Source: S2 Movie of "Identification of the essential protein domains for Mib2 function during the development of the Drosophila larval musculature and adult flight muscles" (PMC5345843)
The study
The authors examine the protein Mind bomb2 (Mib2), a presumed E3 ubiquitin ligase, in Drosophila muscles. They test deletion constructs in embryos and new mib2 alleles in embryos, adults and live pupae.

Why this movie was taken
It is the second control movie, a reference for mib2 mutant pupae filmed in the same way. The pupa comes from the non-mutagenized strain. Mhc-tau::GFP labels muscle tissue; a tinC*-GFP transgene, active in the dorsal vessel (heart), is also present. Both are GFP, shown in one grey channel. Single panel, dorso-lateral view of an intact live pupa, pupal stages P4-P8, 22°C. Confocal, 10x dry objective; stacks of 25-32 sections, 7-8 µm apart, were acquired every 5 min (the interval between movie frames is not stated). Printed clock is h:min:s, from -2:00:00 to 65:00:00; zero is the onset of abdominal compaction. Scale bar 100 µm. Where drawn, arrowheads mark thoracic dorsal longitudinal muscles (DLMs) and empty arrowheads mark dorso-ventral muscles (DVMs).

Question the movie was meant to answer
What happens to the labelled muscles of the thorax and abdomen during metamorphosis in a control pupa, and when?

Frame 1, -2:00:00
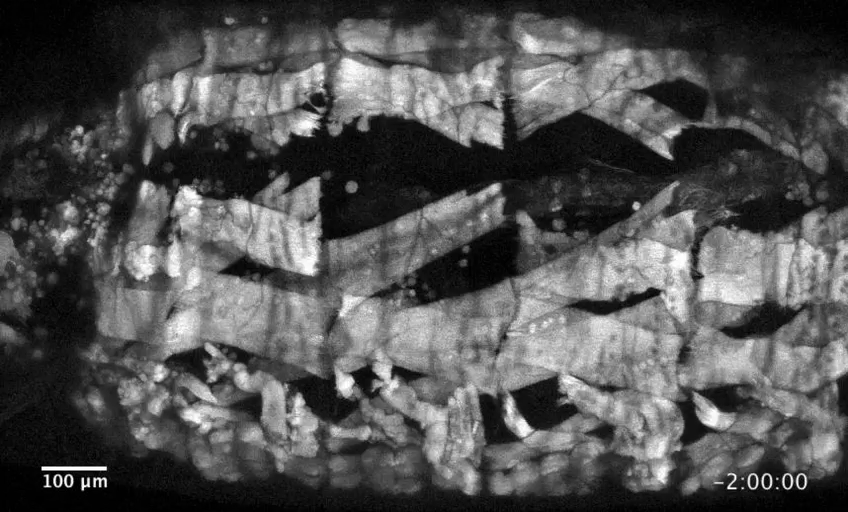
This is a pupa about to replace much of its larval musculature. Each larval body-wall muscle is one multinucleate fibre anchored to the epidermis at segment borders; together they moved the larva, and in the early pupa they power the contractions that reshape the body. In other work, steroid (ecdysone) signalling sends most of them into histolysis, while some abdominal dorsal internal oblique muscles survive and remodel, and adult flight muscles form from myoblasts, the DLMs on larval templates and the DVMs de novo. This control sets the normal timetable against which loss of Mib2, needed for muscle integrity, can be judged.

Two hours before abdominal compaction, most dorsal abdominal muscles are still intact: broad, strongly Mhc-tau::GFP-positive sheets flank the dorsal midline and meet end to end at segment borders. Between them, a dim longitudinal band with fine fibres is probably the dorsal vessel. Breakdown seems already under way elsewhere. The presumed thoracic end, where the abdominal rows stop, holds scattered rounded GFP-positive bodies instead of sheets, likely muscle fragments or blood cells that engulfed them. Lateral muscles look shortened and lumpy, either dying or contracted; one frame cannot decide. No flight muscles are recognizable yet.

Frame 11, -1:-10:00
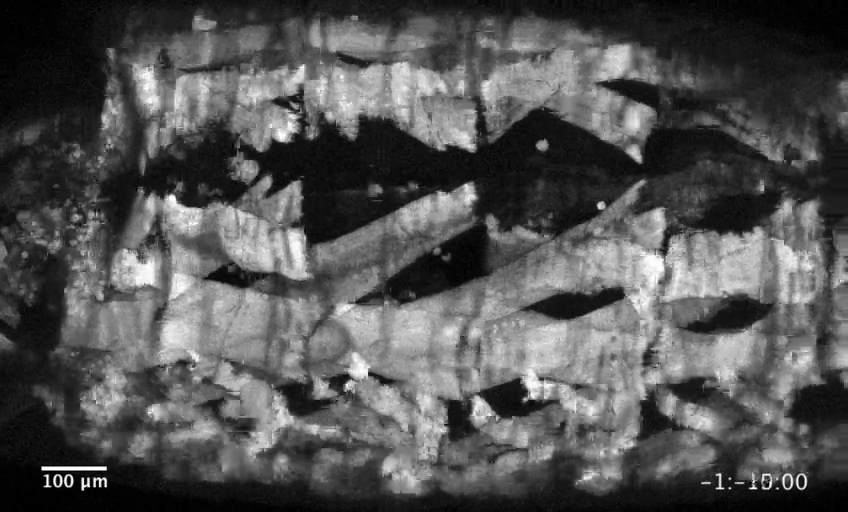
The dorsal abdominal muscles stay attached and labelled but begin to pull the abdomen together. Over these roughly 50 minutes no sheet clearly detaches, rounds up or loses Mhc-tau::GFP, and most fibres still meet at the segment borders, so breakdown has not visibly spread to this group.

The abdominal rows move toward the presumed thoracic end unevenly: the muscles' front limit near the midline advances by less than 10 µm, while the mid-abdominal borders behind it advance by about 50 µm, partly slipping back in between. Successive segments therefore shorten by roughly 5-10%. Graded shortening with partial relaxation fits muscle contraction better than a drift of the whole animal in its case.

Along the midline, rounded GFP-positive bodies change position between frames, while a short row of them on one dorsal muscle stays put. The movers are probably blood cells or fragments carried in the hemolymph, and the stationary ones may be adhering blood cells. The lateral muscles never relax into smooth fibres, which favours degeneration over brief contraction, though image compression makes any new fragmentation there unreliable. The thoracic debris persists, still without recognizable flight muscles.

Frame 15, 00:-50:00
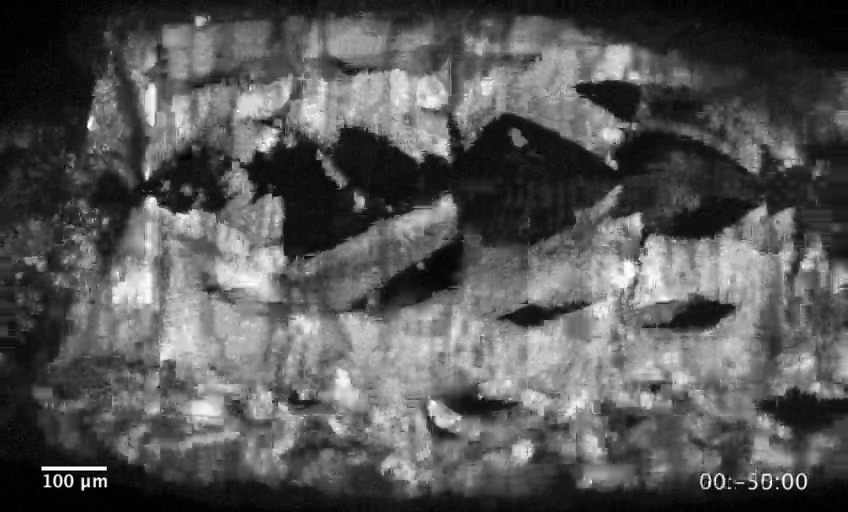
The abdominal muscles go on pulling the body wall toward the thorax, an early movement before compaction proper. The rows hold still at first, then shift forward by roughly 25-45 µm in the last 10 minutes. The shift is again uneven: the segment borders behind advance while the muscles' thoracic limit near the midline barely moves, so the foremost visible segment shortens by about 10% and the next ones keep almost the same length. That again points to local contraction, now concentrated at the front, though one step cannot show whether it will relax.

Several gaps among the lateral muscles and between neighbouring dorsal fibres narrow or close, as expected if shortening fibres widen or tissue is pushed together; smearing by compression prevents counting new fragments there. The dorsal sheets keep their Mhc-tau::GFP and their attachments at segment borders, so they can still transmit force.

In the midline space, an elongated GFP-positive strand appears, probably a loose muscle fragment or clustered blood cells. Its origin is not visible.

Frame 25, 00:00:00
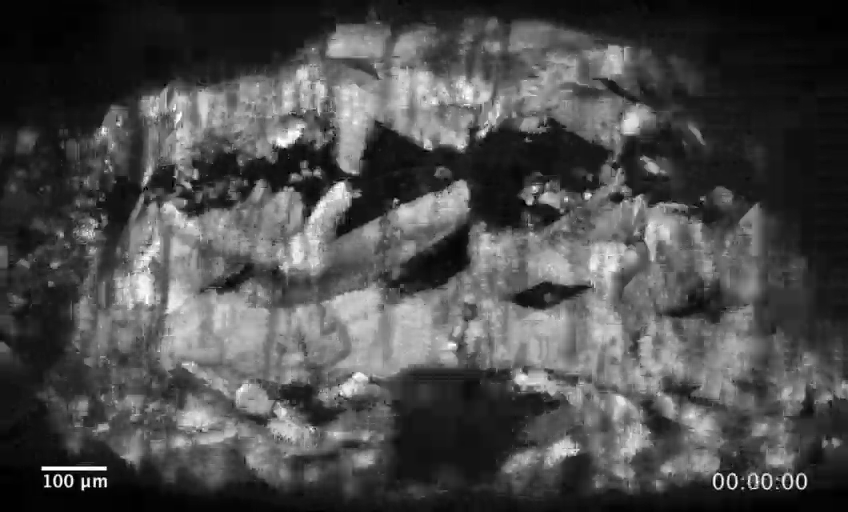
The pupa enters abdominal compaction, while dying larval muscles break up around dorsal fibres that still hold. The forward shift relaxes, returns and relaxes again: within about 10 minutes the mid-abdominal borders move back by roughly 20 µm, then forward by as much, then back once more by -0:20. This repetition supports rhythmic or transient muscle contraction. In the last 10 minutes the hindmost visible rows withdraw toward the thorax and lose their regular outline, and the far flank recedes.

Lateral muscles now show clear rounded lumps, confirming degeneration over simple contraction. Dorsally, GFP-positive bodies gather along the midline edge of one segment's muscles, probably fragments or blood cells engulfing them. Nearby, short thick fibres jut into the midline space, perhaps having lost one attachment. Neighbouring oblique and longitudinal sheets stay anchored and Mhc-tau::GFP-positive, so destruction is selective. In other work the dorsal external obliques begin to disintegrate just before head eversion while the deeper internal obliques resist [PMC4855724].

A large, sharp-edged dark region abruptly replaces lateral signal, too fast for histolysis alone. Prepupae elsewhere form an abdominal gas bubble before head eversion; such gas could displace or optically hide the muscles here, but this is a guess. Flight muscles remain unrecognizable.

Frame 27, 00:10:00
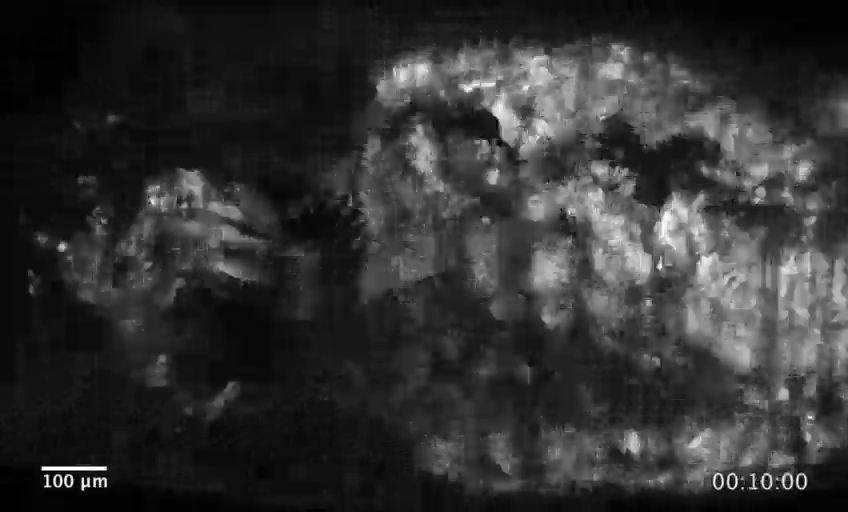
The pupa repositions its body violently within ten minutes. The abdomen's apparent thoracic margin lies roughly 300-400 µm farther back, and its hind part now runs out of view, so how much it has shortened cannot be measured. In other work, head eversion comes with vigorous abdominal muscle contraction and compresses and shifts the abdomen backward [PMC4855724]. This displacement fits that, though the head cannot be identified here.

The still-attached dorsal muscles probably supply the force. Their smooth sheets are now crumpled and lumpy while keeping Mhc-tau::GFP. Contraction and folding explain so fast a change better than mass histolysis, although movement during scanning may add some disorder.

A few roughly parallel fibres now stand in the presumed thorax, separated from the abdomen by a dim zone. They are more likely persisting larval muscles than new flight muscles, possibly the templates for the DLMs, since new fibres could not form in ten minutes. They were probably carried into view by the backward shift, having lain farther forward before; in the study's other control pupa the templates already sit ahead of the abdomen before compaction.

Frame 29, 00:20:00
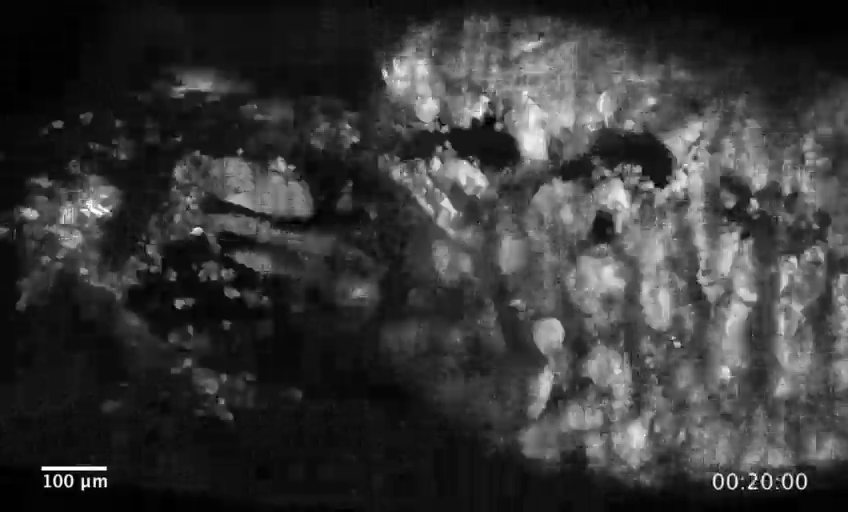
The pupa settles into its new layout, with a clearer thorax in front of an abdomen packed into narrow segments. The abdomen's thoracic margin near the midline barely moves, so the violent shift has largely ended, though the flank still recedes by more than 100 µm and the hind end stays out of view.

Abdominal muscles retain Mhc-tau::GFP but form short, lumpy blocks in repeated rows instead of smooth sheets. One is a rounded body with a narrow tail, probably a fibre that lost an attachment and recoiled; others may simply be contracted.

In the thorax, about three parallel fibres, roughly 150-200 µm long, now stand out among many loose rounded GFP-positive bodies. Their number and orientation fit the three larval oblique muscles that elsewhere escape histolysis and template the DLMs, strengthening that reading. The loose bodies are probably debris of neighbouring muscles or blood cells engulfing it.

Sharp-edged dark spaces persist among the abdominal muscles, so they may be unlabelled tissue such as fat body instead of gas.

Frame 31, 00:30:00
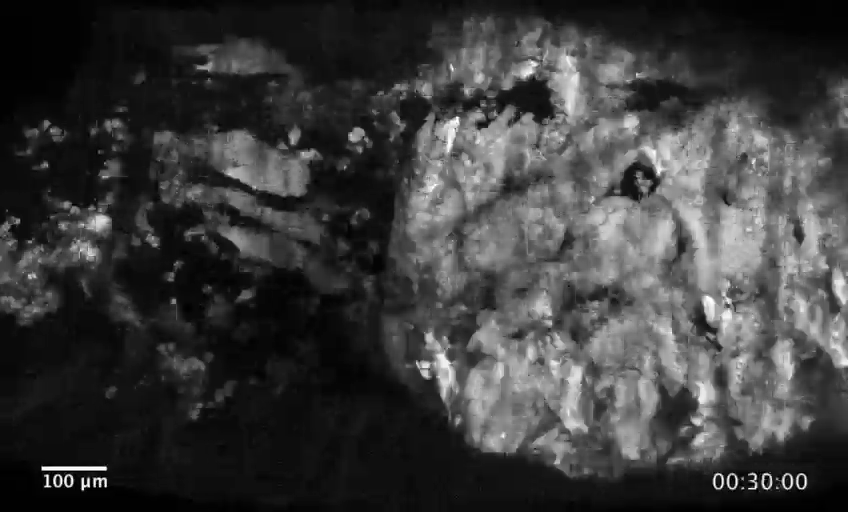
The body is still being mechanically reshaped, in the thorax as well as the abdomen. The abdomen's front becomes a compact, rounded edge: the flank that had receded comes forward again by roughly 100 µm, while the opposite side withdraws by about 50 µm. The three presumed DLM templates slide sideways by about 40 µm toward the opposite flank, and a further fibre becomes clearer on that side. This suggests that the animal rolls or straightens inside its case, probably driven by contraction and internal pressure, more than that the abdomen shortens further.

Inside the abdomen, the narrow muscle rows merge into broad, lumpy GFP-positive tissue with short, intense fibres along the flank. Muscles may be bunching or pressed against the body wall; diffuse signal could also be other tissue brought into view, so this is not evidence of mass histolysis. The tailed body can no longer be followed. The large dark spaces shrink and shift, so their contents are mobile, leaving gas or displaced fat body both possible.

The templates keep their spacing and Mhc-tau::GFP as they move, so they are probably anchored to a body wall that moves with them, while the loose bodies around them rearrange, consistent with moving hemolymph.

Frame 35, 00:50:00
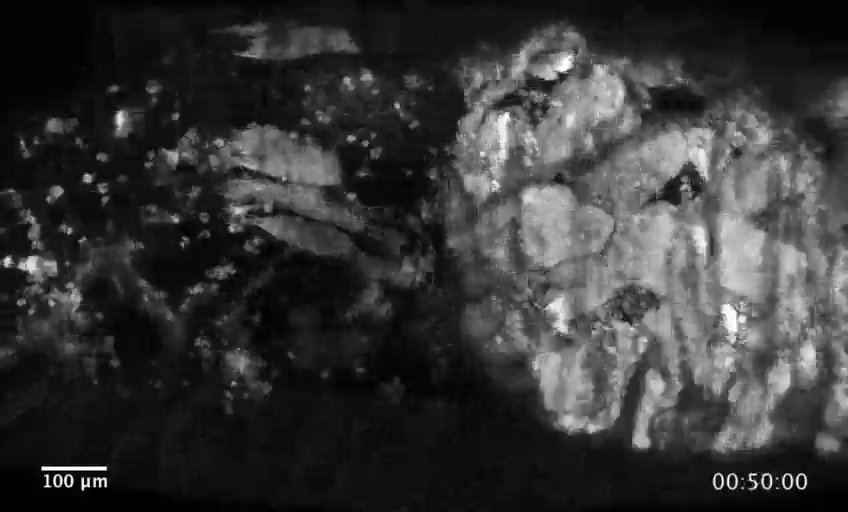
The pupa keeps sliding backward in its case, and the abdomen moves farther than the thorax. The presumed DLM templates move back about 50 µm, in a larger and then a smaller step, while keeping their spacing and Mhc-tau::GFP. The abdomen's front recedes roughly 100 µm and its near flank about 150 µm, widening the dim zone between the two. Whole-body movement therefore explains only part of this; the rest probably reflects abdominal shortening and turning, though the hind end stays hidden.

The abdominal tissue that looked merged resolves into rounded blocks about 80-120 µm across, separated by clefts, with a club-shaped fibre standing alone on the flank. These are probably larval muscles contracting, or recoiling after losing attachments, but fat body may add signal. One dark pocket travels back with its neighbours, which argues against free gas there; another holds small grainy bodies, perhaps blood cells or debris.

In the thorax, loose GFP-positive bodies spread more widely, as expected if hemolymph carries them. A separate frayed fibre comes fully into view, possibly a template of the opposite side.

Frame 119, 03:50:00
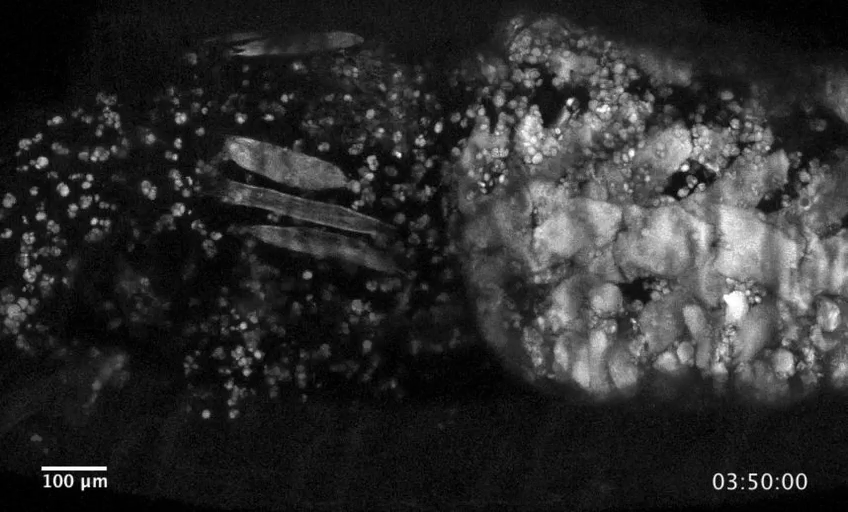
The pupa has stopped shifting, and selective histolysis now dominates. Its abdominal front and its thoracic fibres hold position; the near flank draws in by roughly 50-110 µm, mostly in the first 70 minutes.

Flank muscles round into clubs and balls, while fibres on the opposite flank give way to crowds of GFP-positive spheres, roughly 15-20 µm across. Sharper images help reveal them, but more appear from 3:00 to 3:50 at similar clarity, invading an oblique sheet that had been intact. They are probably muscle fragments (sarcolytes) or blood cells filled with them, and look small for fat-body cells. A segmental row of blocky muscles near the midline stays in register and strongly labelled, so these are either persisting muscles or later targets.

The movie's labels confirm the three thoracic fibres and the separate frayed one as DLM templates. They remain anchored and smooth out amid dispersed spheres, so they are spared; no splitting is visible yet, and fusing myoblasts would not be resolved here.

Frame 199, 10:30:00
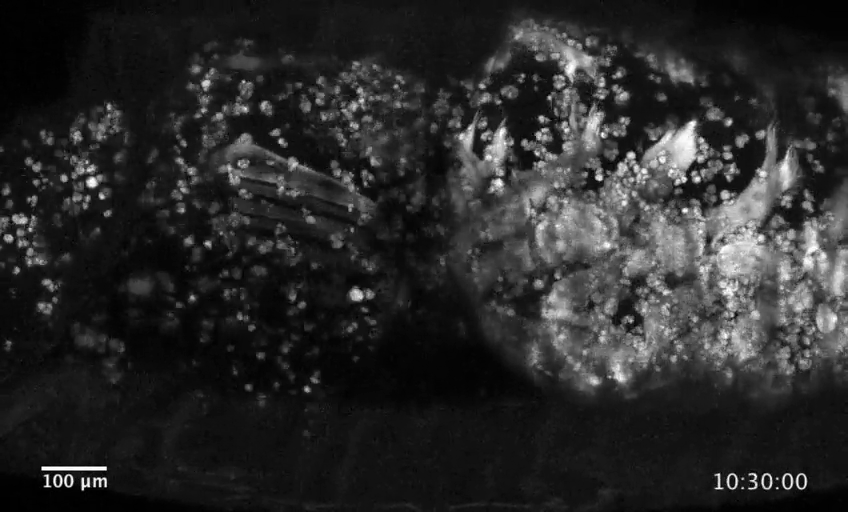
Histolysis now reaches the blocky abdominal row near the midline, showing that these muscles were late targets rather than survivors. They hold in register until about 6:00. Clefts then widen at the segment borders, and by 8:20-9:20 two blocks have rounded up as if released from their attachments. By 10:30 much of the row is eroding into GFP-positive spheres, as are the flank clubs. In other work the more lateral dorsal external obliques break down 5-10 h after head eversion [PMC4855724], which fits this row. Farther over, the earlier crowd of spheres thins and spreads into dark, presumably fluid-filled spaces, consistent with hemolymph dispersing sarcolytes or blood cells loaded with them.

This clearing exposes segmentally repeated, tapered fibres that stay strongly Mhc-tau::GFP-positive and keep their positions. They are probably the dorsal internal oblique muscles that elsewhere survive and remodel; their frayed tips might be remodelling attachments.

The DLM templates taper and lengthen, the largest from about 200 to 250 µm by 8:30, as expected of myotubes that elsewhere extend dynamic ends toward their tendon cells at about this stage [PMC6005683]. They also dim relative to nearby spheres, pack closer and look streaked, and the opposite-side one nearly disappears. Elsewhere, templates lose larval myofibrils while myoblasts fuse and splitting begins, but overlying spheres and depth prevent confirming splitting here.

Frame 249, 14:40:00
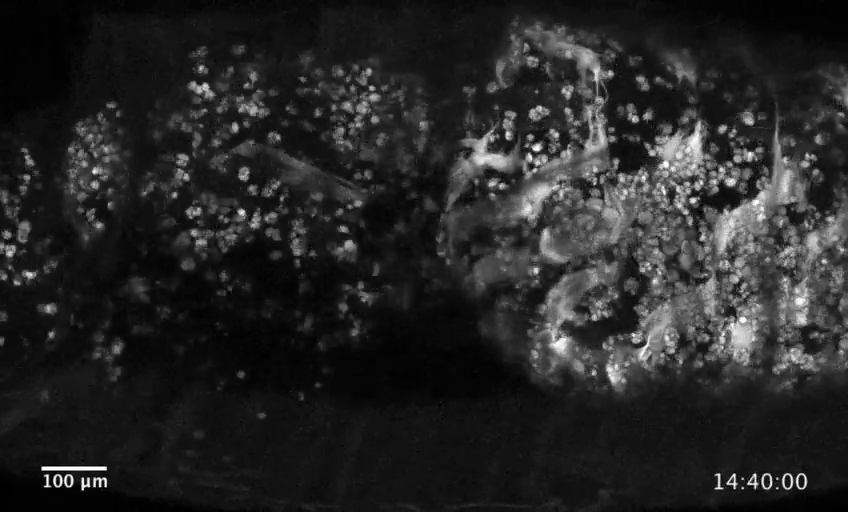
Histolysis finishes dismantling much of the blocky abdominal row, while a smaller set of fibres endures. The largest rounded block erodes first, dissolving into spheres by about 12:40; neighbouring tissue then loosens more slowly. Many spheres look grainy or lobed, which favours blood cells packed with sarcolytes over bare fragments, though no engulfment is visible.

As debris clears, smooth oblique and curved fibres emerge in the front abdomen. They are probably persisting muscles, but the curved ones could be late-dying and recoiled. One tapered fibre farther back draws its tip into a longer, finer point, perhaps as its attachment remodels; a fan-shaped neighbour becomes partly hidden by spheres, so its fate cannot be judged.

The DLM templates fade progressively, leaving mainly one pale band, while nearby spheres stay strongly labelled. General bleaching therefore explains this poorly; loss of larval cytoskeleton or weaker Mhc reporter activity fits, but increasing depth remains possible. The band also shortens slightly, from about 240 to 210 µm, perhaps an early start of compaction. Splitting is still unresolved. Spheres also gather in an oval group ahead of the thorax, suggesting hemolymph is confined by developing tissue there.

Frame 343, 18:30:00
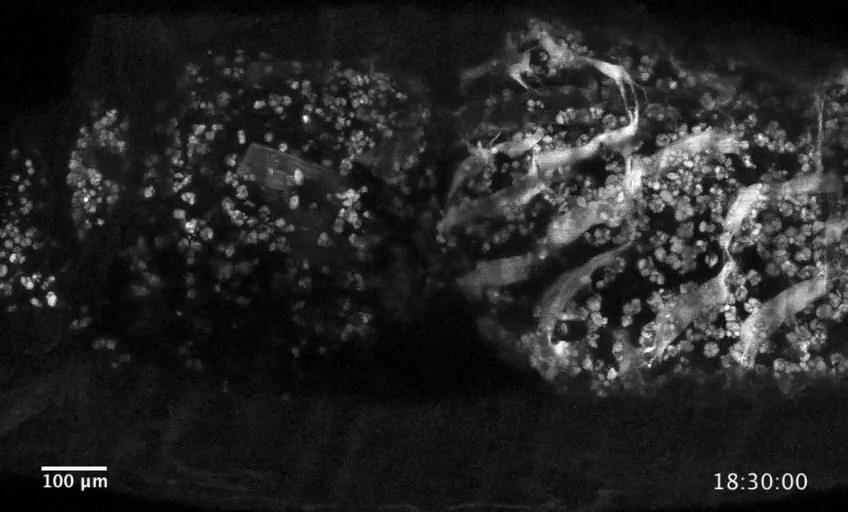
Histolysis has cleared nearly all of the blocky abdominal row, leaving a segmentally repeated set of oblique fibres. The remaining tissue is still dissolving at 16:00; by 17:20 these fibres stand clear, smooth and strongly Mhc-tau::GFP-positive, and then they largely hold position. A focus shift may exaggerate the suddenness. Their repeated pattern strengthens the identification as persistent dorsal internal oblique muscles. Some taper into thin strands that run along a segment border and reach the end of a neighbouring fibre, one pair spanning the dorsal midline; these are probably remodelling attachments. The fan-shaped end near the midline now proves to belong to one such fibre.

The spheres become separate, lobed bodies surrounded by dark fluid, further favouring blood cells packed with sarcolytes, though in other work such bodies are described simply as sarcolytes that keep tau-GFP for days [PMC4855724]. Some lie over the survivors, making those look grainier by 18:30, but attack on them is not shown.

The DLM stays in view as one pale, broad, blunt-ended band, marked by the movie's arrowhead at 18:00. It shortens from about 210 to 170 µm, mostly after 17:00, while fine lengthwise streaks sharpen in it. This is probably the onset of myotube compaction. The streaks may be cytoskeletal bundles or the borders of split fibres, and the two cannot be told apart here.

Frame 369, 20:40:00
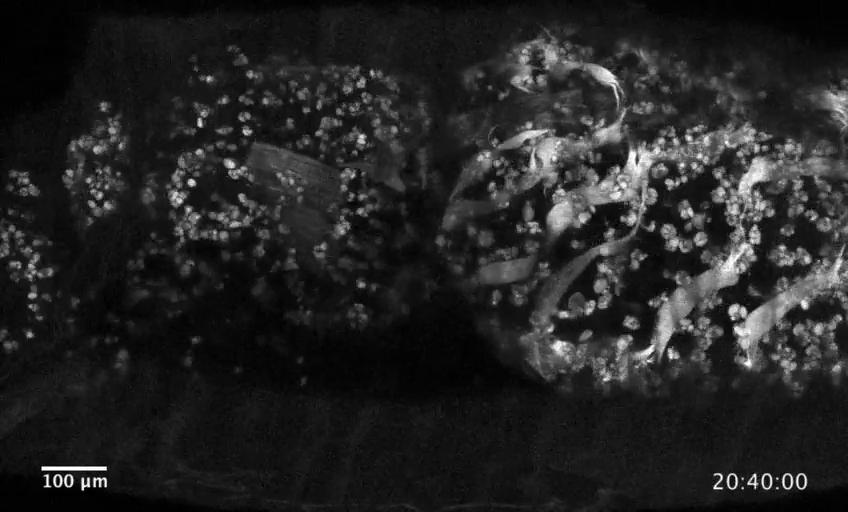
The persistent abdominal fibres are remodelling rather than following the rest into histolysis. Most stay smooth, strongly Mhc-tau::GFP-positive and in place, while their ends change. One strand lying along a segment border thins and stretches around 19:20-20:00, then is obscured by spheres. A front-abdominal curved fibre becomes joined by a long fine strand, drawn along the border, to the fibre behind. It is therefore anchored, which favours persistence over late recoil. These strands are probably attachments drawn out under tension. One oblique fibre nearer the flank narrows under adhering spheres, so late destruction remains possible there.

The lobed spheres stand farther apart in darker fluid, fitting dispersal by hemolymph more than new muscle breakdown.

In the thorax, spheres clear from over the DLM, which becomes more continuous, shortens a little further to about 155 µm, and a second pale band appears beside it. In other work, myoblast fusion into DLMs ends at about this stage and the myotubes are compacting [PMC6005683]. About six fine lengthwise streaks now stand roughly 10 µm apart across the band. That is narrow for whole flight-muscle fibres, so they are probably bundles of tau-bound microtubules inside one or more fibres, whose borders are not resolved.

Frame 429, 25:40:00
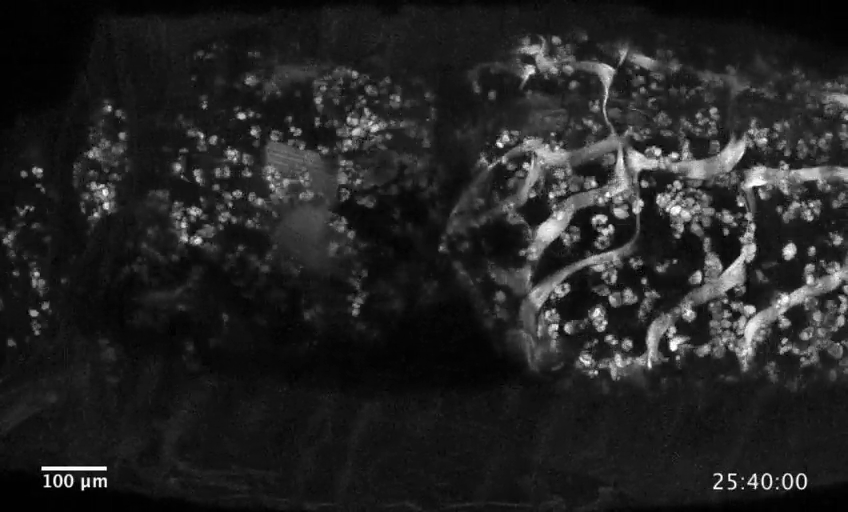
The flight muscles go on compacting while the surviving abdominal fibres thin without breaking down. The labelled DLM band shrinks from about 155 to 105 µm, mostly by 23:10, and ends up blunt, with fine parallel streaks. In other work, DLM myotubes compact by about this stage while long tendon-cell extensions hold their ends, building the tension that organizes myofibrils [PMC6005683]; those extensions would be unlabelled here. The second pale band becomes a rounded body, so it may be a DVM seen nearly end-on instead of another DLM.

In the abdomen, spheres clear from a longitudinal fibre near the midline, which stands smooth and anchored by 24:50. Long strands lie along the segment borders and reach from fibre to fibre, one spanning the dorsal midline, tying the fibres into a repeated lattice. Several oblique fibres narrow yet stay continuous, favouring the atrophy known in remodelling dorsal internal obliques [PMC4785973] over destruction. One blunt front fibre fades, perhaps a late casualty or lost from view. Spheres remain abundant, so debris disposal is unfinished.

